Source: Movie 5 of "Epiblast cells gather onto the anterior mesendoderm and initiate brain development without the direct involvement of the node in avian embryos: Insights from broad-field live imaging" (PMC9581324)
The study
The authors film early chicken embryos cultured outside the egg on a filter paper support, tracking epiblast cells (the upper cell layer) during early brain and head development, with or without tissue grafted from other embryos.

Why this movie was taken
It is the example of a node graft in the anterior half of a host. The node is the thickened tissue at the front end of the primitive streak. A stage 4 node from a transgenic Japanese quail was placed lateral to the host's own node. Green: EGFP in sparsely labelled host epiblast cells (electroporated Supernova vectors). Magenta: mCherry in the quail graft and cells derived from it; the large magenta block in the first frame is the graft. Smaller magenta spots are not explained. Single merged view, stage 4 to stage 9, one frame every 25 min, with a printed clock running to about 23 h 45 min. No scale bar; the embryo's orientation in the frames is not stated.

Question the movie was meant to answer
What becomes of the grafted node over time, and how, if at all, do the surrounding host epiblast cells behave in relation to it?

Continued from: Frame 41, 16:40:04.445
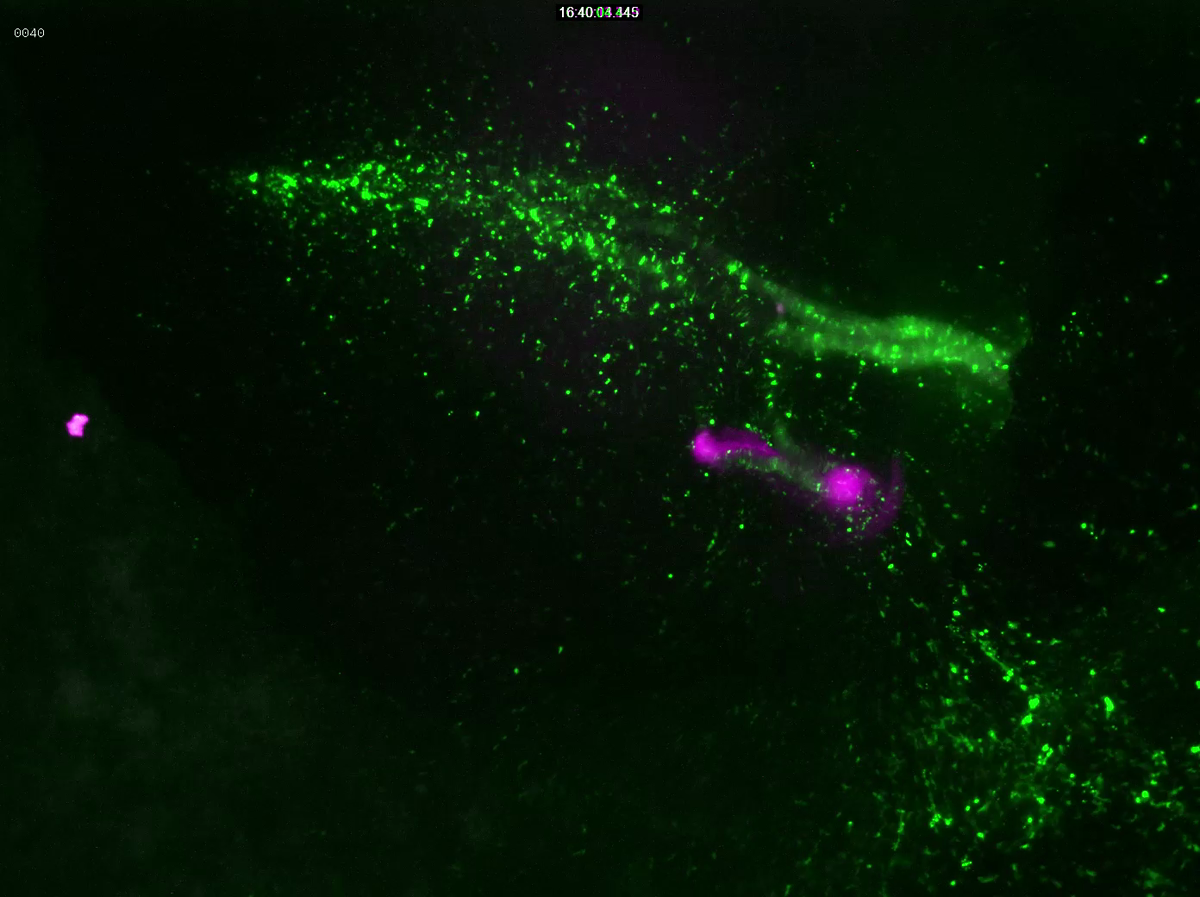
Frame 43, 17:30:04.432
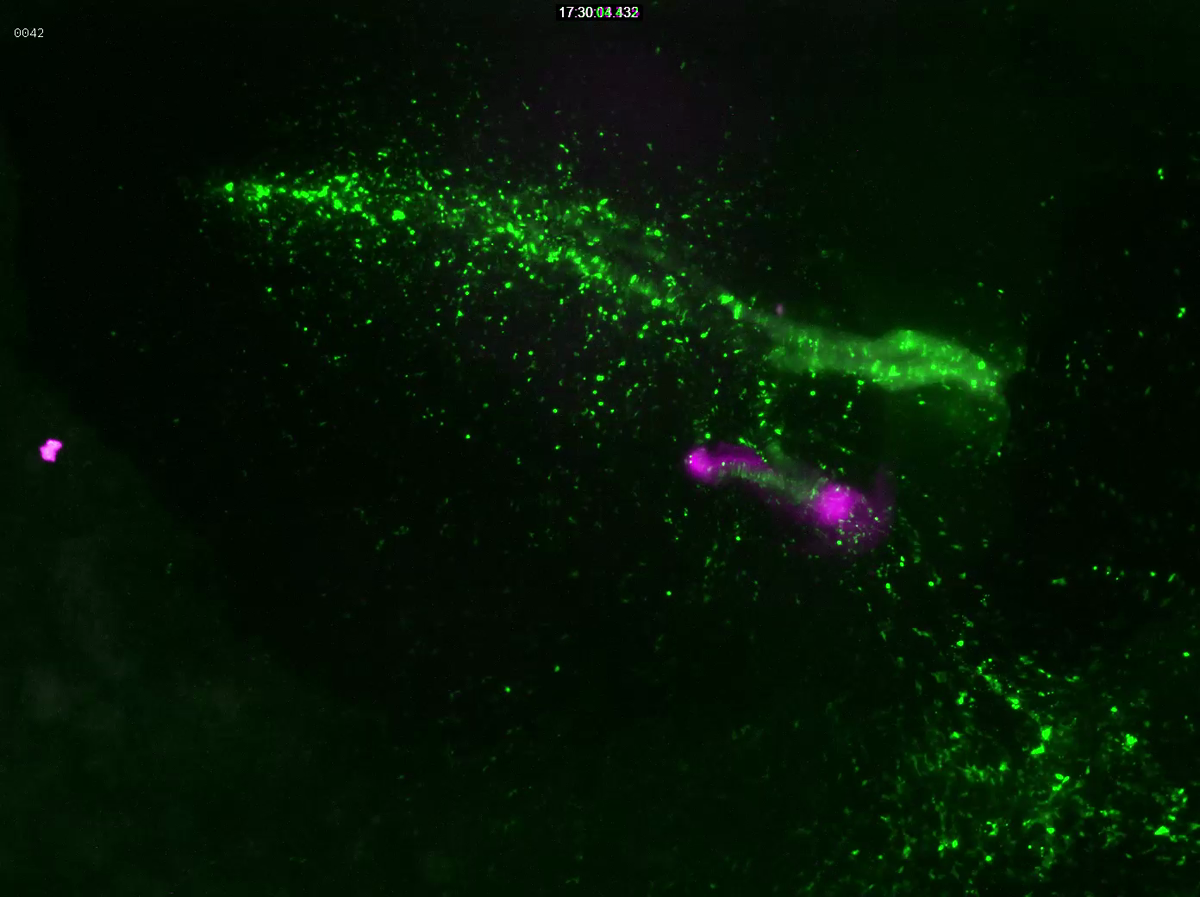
The host's brain tube is beginning to regionalise: its EGFP-rich front widens into a clearer bulge behind the tip, probably a swelling vesicle, with narrower tube following tailward. This strengthens the vesicle reading, and lumen expansion in a largely closed tube would explain the widening. The tip bends slightly toward the graft's side, while the fork between the folds becomes harder to see as they come together, and the tail end extends a little further.

Beside the graft, the second neural rudiment consolidates without elongating. Its EGFP band becomes more continuous along the bridge and reaches further toward the inner lobe, while its axis-facing arm shortens, so folding probably proceeds tailward here too. Border-side epiblast is still advancing on it. The two mCherry lobes nearly keep their spacing, so the graft's axial extension has stalled. The mCherry arc beyond the outer lobe softens, making its head-fold identity less secure. EGFP cells remain scattered over that lobe, but the border stripe recedes again, giving no sign of distant recruitment.

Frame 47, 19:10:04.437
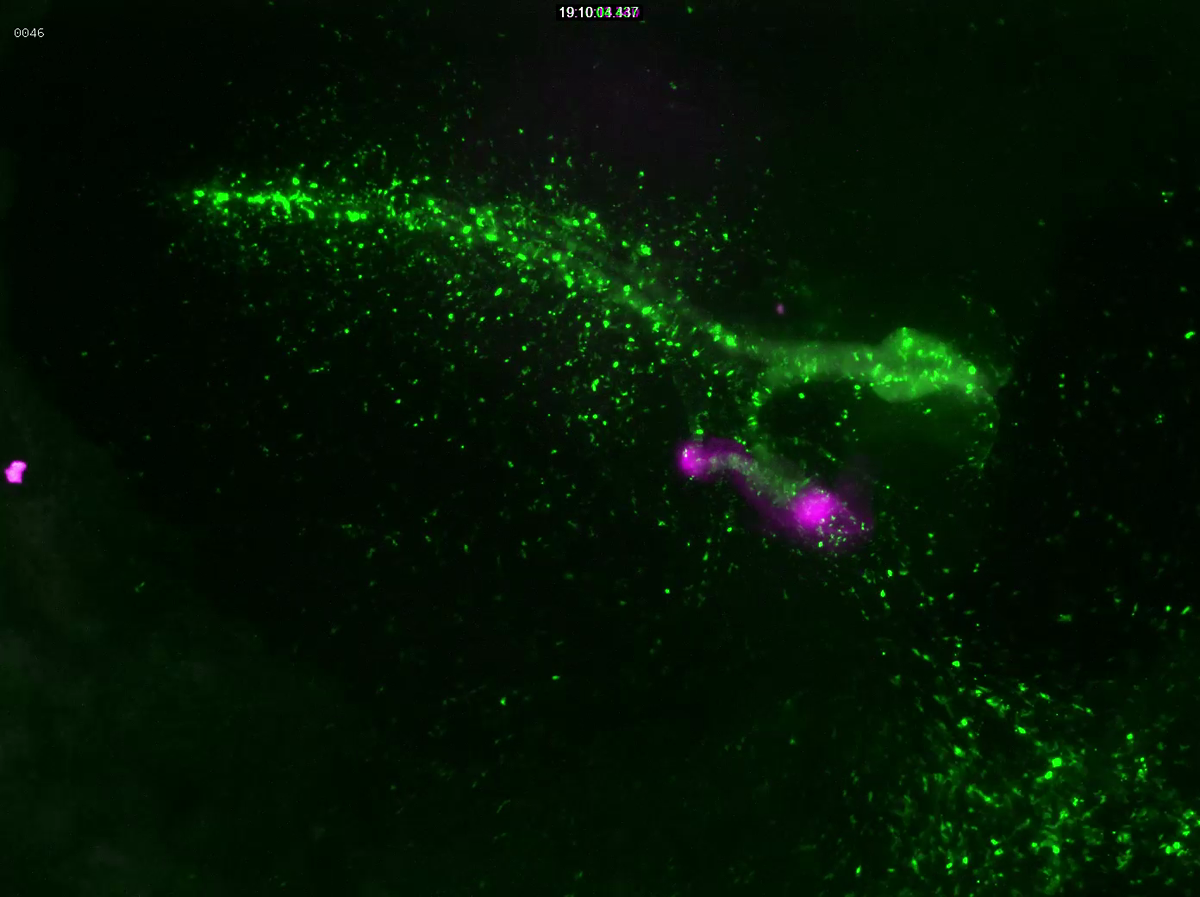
The host's brain tube is regionalising further. Its swelling bulges more sharply on both sides while the tube behind narrows and straightens, and the fork between the folds is almost lost. The swelling is probably the forebrain with early optic outpocketings, though the eye and brain territories are unmarked. The front edge stays put as the tail end keeps extending.

The second neural rudiment becomes denser and broader over the graft's bridge, consistent with further folding and thickening, as border-side epiblast still edges toward it, though more slowly. From about 18 h 20 min, scattered EGFP cells beside it line up into a curved ridge, clear by 18 h 45 min, joining its axis-facing flank to the host's near fold. The two neural plates therefore probably share a border tailward, with separate heads forward, rather than being isolated.

The graft has begun to shorten: its lobes come about 5% closer as the bridge bends. The outer lobe also slips tailward relative to the host head, widening the gap between the two heads by about 6%, perhaps because the shared tissue is being pulled as the host extends. The distant border cells still do not approach.

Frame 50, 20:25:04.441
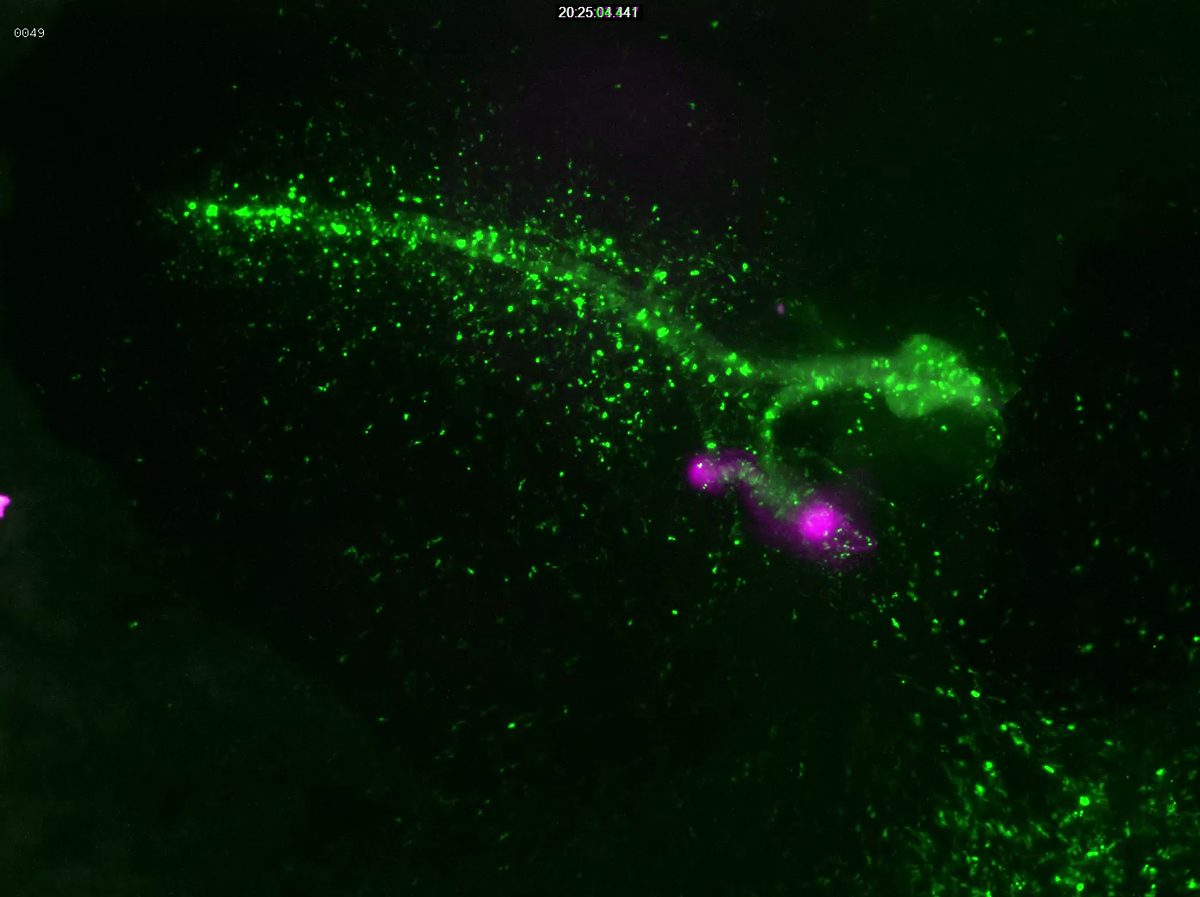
The host's optic-like outpocketings are growing. Its EGFP-rich anterior vesicle bulges further to both sides, more sharply set off from the tube behind, which supports early optic vesicles. Further tailward, a continuous diffuse EGFP band replaces much of the loose scatter along the axis, so trunk neural plate is probably folding and closing there too.

The ridge joining the two rudiments strengthens steadily into a smooth, dense arc merging with the host tube, as expected if a shared neural-plate edge is lifting into a fold. A second, fainter strand runs from the inner lobe toward the host axis, perhaps the tailward edge of the shared plate. Beside the outer lobe, the second rudiment's EGFP band brightens and broadens slightly, but without paired bulges like the host's.

Convergence on the graft has now ended: EGFP cells on the border-facing flank no longer approach and mostly drift slightly outward, so further broadening of the rudiment owes more to folding, thickening or growth than to arriving cells. The graft lobes come another 5% closer, and the outer lobe lags slightly behind the host vesicle and inner lobe. Distant border EGFP cells move farther away.

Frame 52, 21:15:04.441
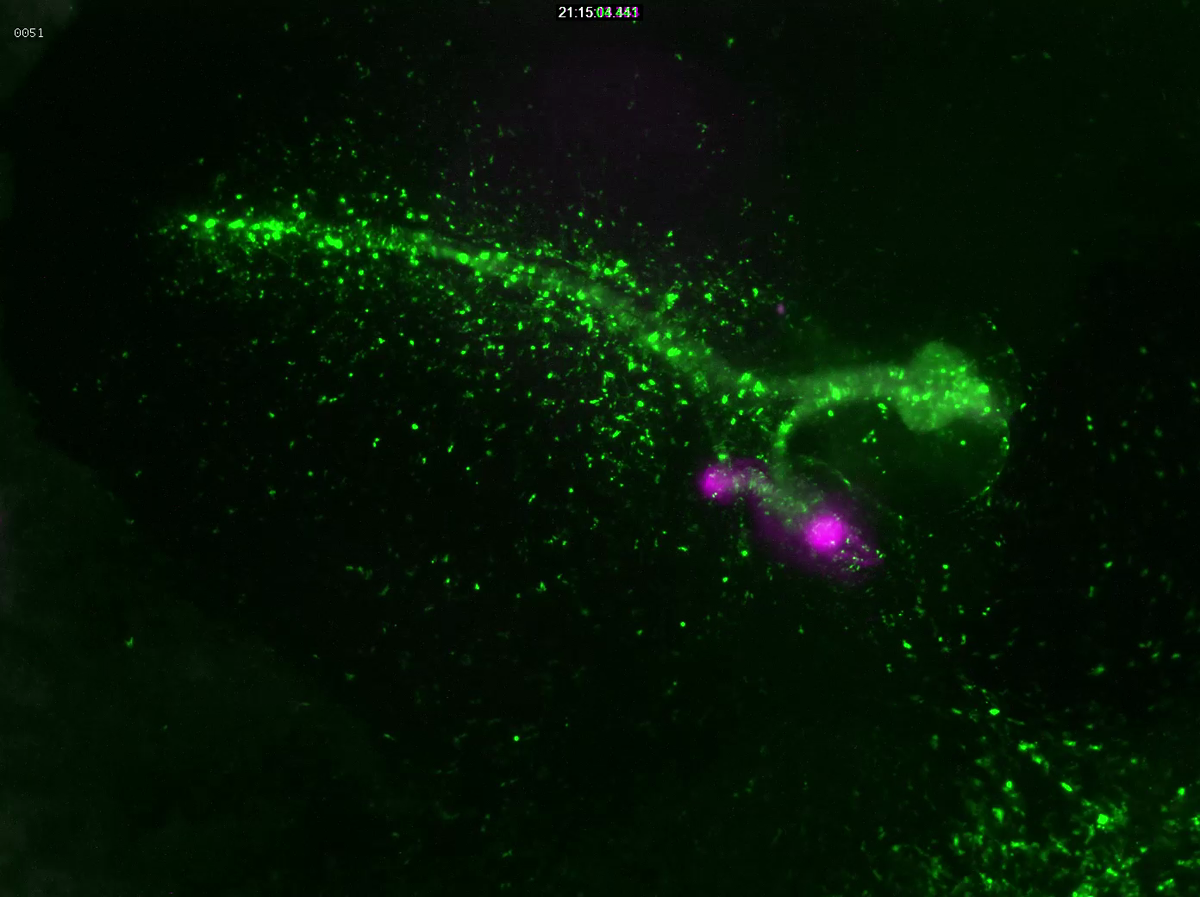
The host is closing and lengthening its trunk while its head still swells. The diffuse EGFP band along the axis becomes more continuous toward the tail, with a thin, sharp line in its midline, consistent with trunk neural folds meeting. The stretch from the tail end to the shared junction lengthens by about 3%. The anterior vesicle widens by a further tenth or so, as expected if optic outpocketing continues.

Trunk elongation is probably pushing the shared tissue headward: the junction, the graft's inner lobe and the host vesicle advance about equally, while the outer lobe lags. The two mCherry lobes therefore sit another 4% closer together, so the graft is probably being slightly compressed. The ridge joining the rudiments bends more tightly, as a continuous sheet would under that push. EGFP remains dense over the bridge, still without paired bulges, so regionalisation of the second rudiment lags or is incomplete.

Distant border EGFP cells drift away again, so late recruitment from there remains unsupported.

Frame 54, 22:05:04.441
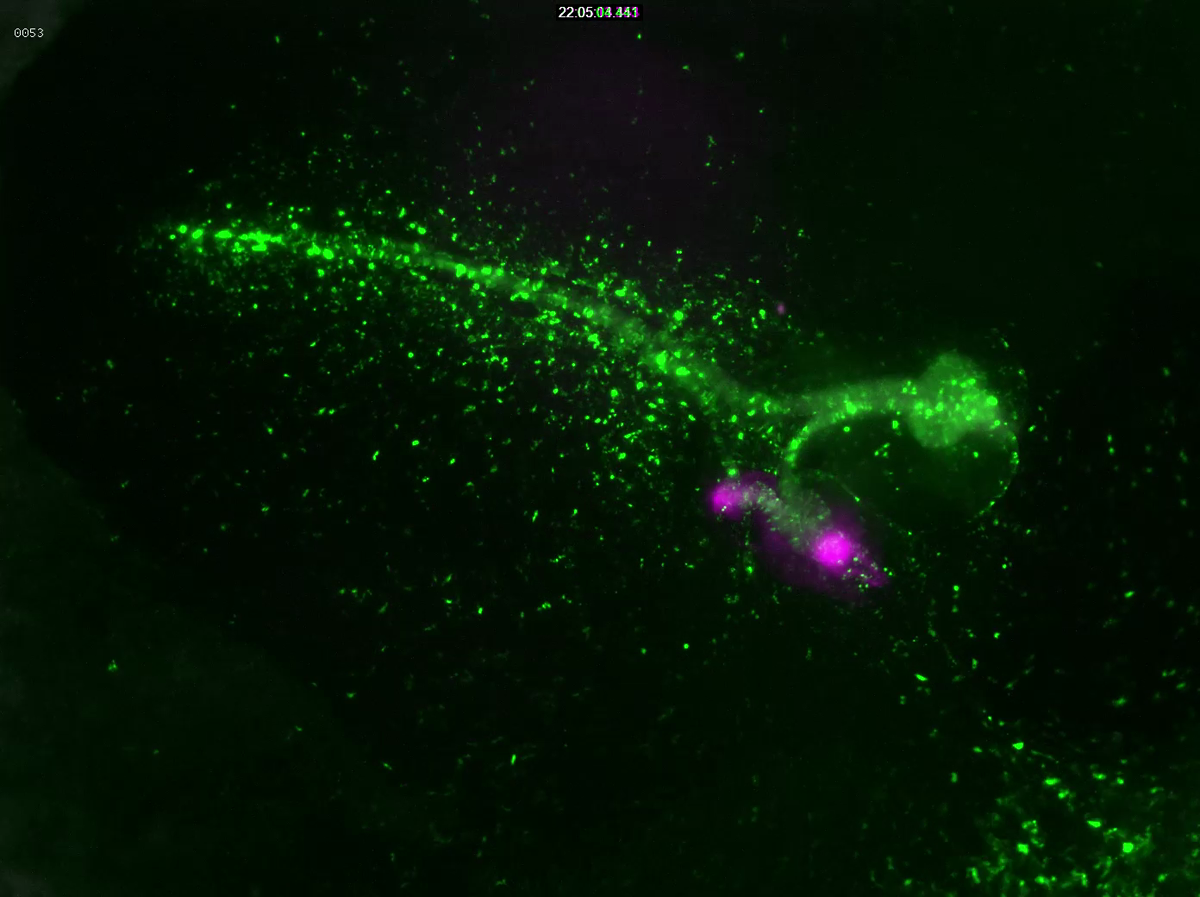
The host keeps lengthening its trunk while its anterior vesicle widens a little more, so the double axis is now mostly being carried along and stretched. The distance from tail end to anterior vesicle rises by about 3%, nearly all of it tailward of the shared junction, as expected from continued axial elongation. The vesicle's further widening, by several percent, is consistent with slow optic outpocketing.

The graft's two mCherry lobes come only about 2% closer, so the compression I inferred is slowing. The outer lobe swings a little further from the host head, widening the gap between the two heads by about 3%. Outward pull from the expanding surrounding sheet may contribute. EGFP over the bridge stays dense and perhaps broadens toward the outer lobe, so the second neural rudiment is probably still thickening, but without paired bulges. The ridge joining it to the host persists, keeping the two plates continuous.

Distant border EGFP cells move still farther away, again giving no support for late recruitment.

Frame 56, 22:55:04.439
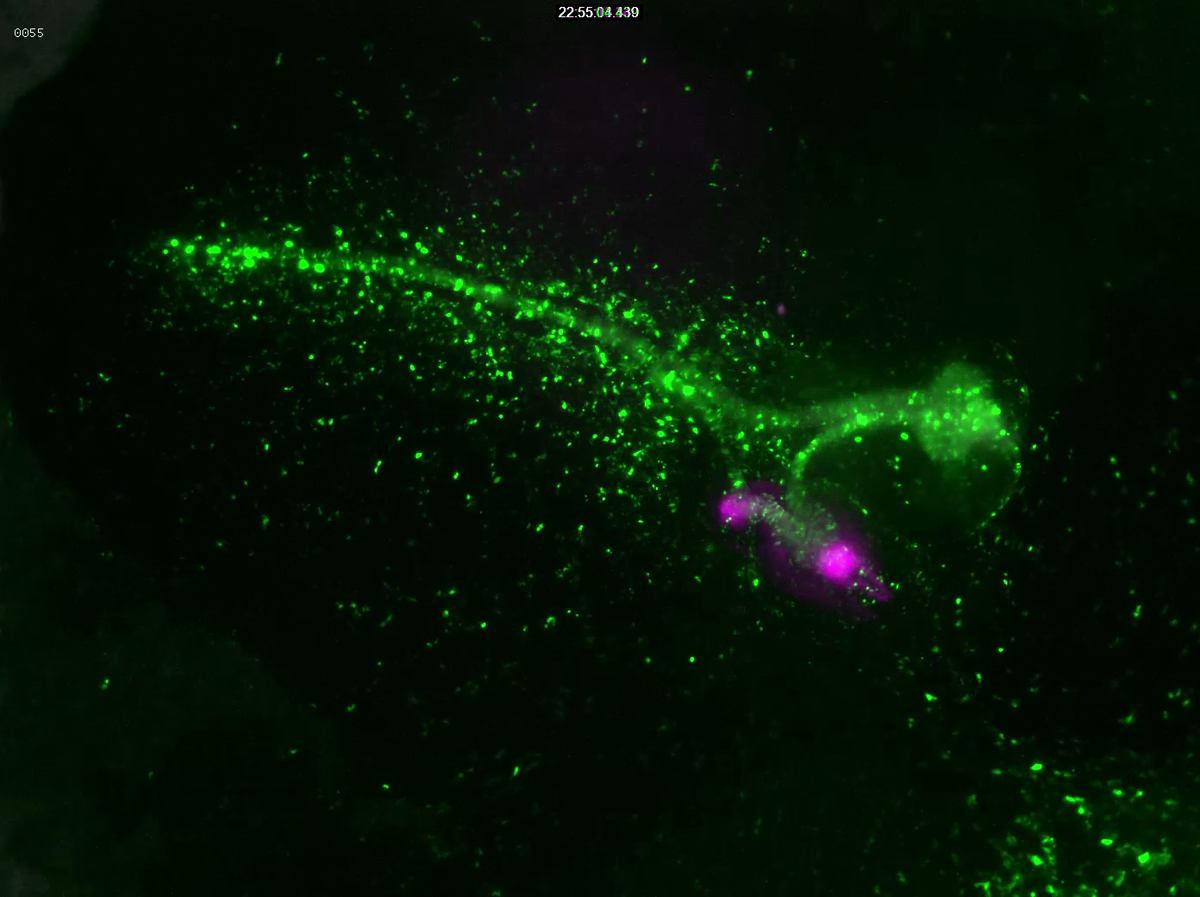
The host keeps elongating its trunk while both heads nearly hold their form. The distance from tail end to anterior vesicle grows by about 2%, all of it tailward of the shared junction; the stretch from there to the vesicle keeps its length, so growth remains tail-driven. The EGFP line along the trunk midline becomes more even, consistent with further fold apposition, and the axis behind the junction bows slightly toward the graft side. The vesicle widens only slightly.

The second neural rudiment stays short, dense and single, without paired bulges, and the ridge still joins it to the host. The graft's two mCherry lobes come closer by about 2% at most and the gap between heads is essentially unchanged, so the pivot I described last time has stopped. Beyond the outer lobe, the mCherry fringe keeps its reach but shows two points, a brighter one headward of the lobe and a fainter one beside it, perhaps graft-derived mesendoderm drawn along a small fold.

EGFP cells beside the graft travel with it, while border cells headward recede by about 4%, as an expanding sheet would carry them. Late recruitment remains unsupported.

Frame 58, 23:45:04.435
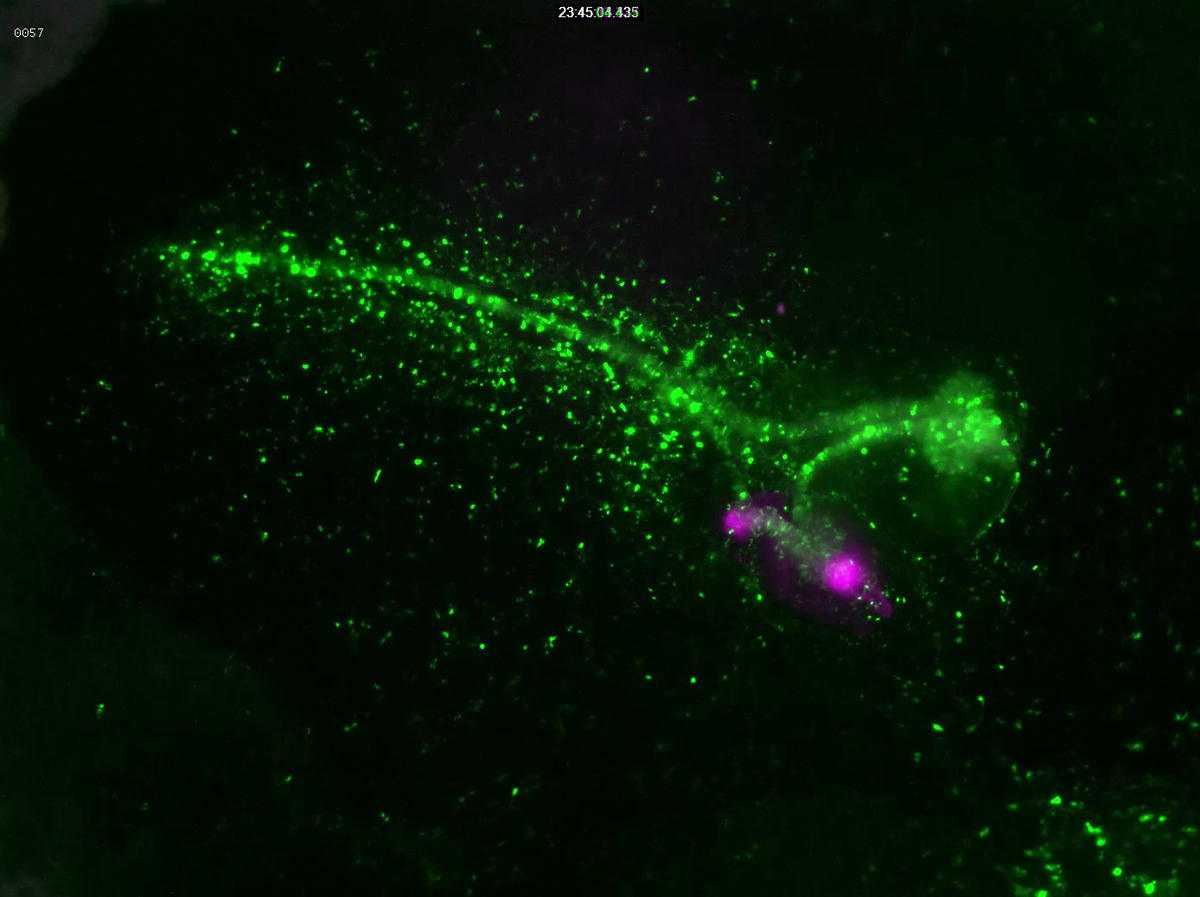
The embryo ends the movie with two head axes sharing one elongating trunk. The host's growth is still tail-driven: the stretch from tail end to junction lengthens by about 2%, while the junction-to-vesicle distance roughly holds. The vesicle keeps its optic-like bulges, and the ridge still joins the two neural plates.

The quail graft's lobes keep their spacing, about a fifth shorter than at the graft's longest near 16 h. Beyond the outer lobe, mCherry forms a narrow, rounded finger dotted with EGFP-positive host cells, with the fainter point still visible beside it. I read these as parts of a single small fold, possibly a rudimentary head fold, rather than separate streams. EGFP-positive host cells stay dense over the bridge without paired bulges.

Distant border cells recede a further 5% or so from the outer lobe. Overall, the graft stayed largely coherent, formed a short axis and probably organized nearby host epiblast into a small neural rudiment. That epiblast converged on the graft from close by, mainly from its border-facing side between about 9 h 35 min and 19 h, and folded there; the movie shows no long-range recruitment. Whether its cells also changed fate cannot be told without markers.

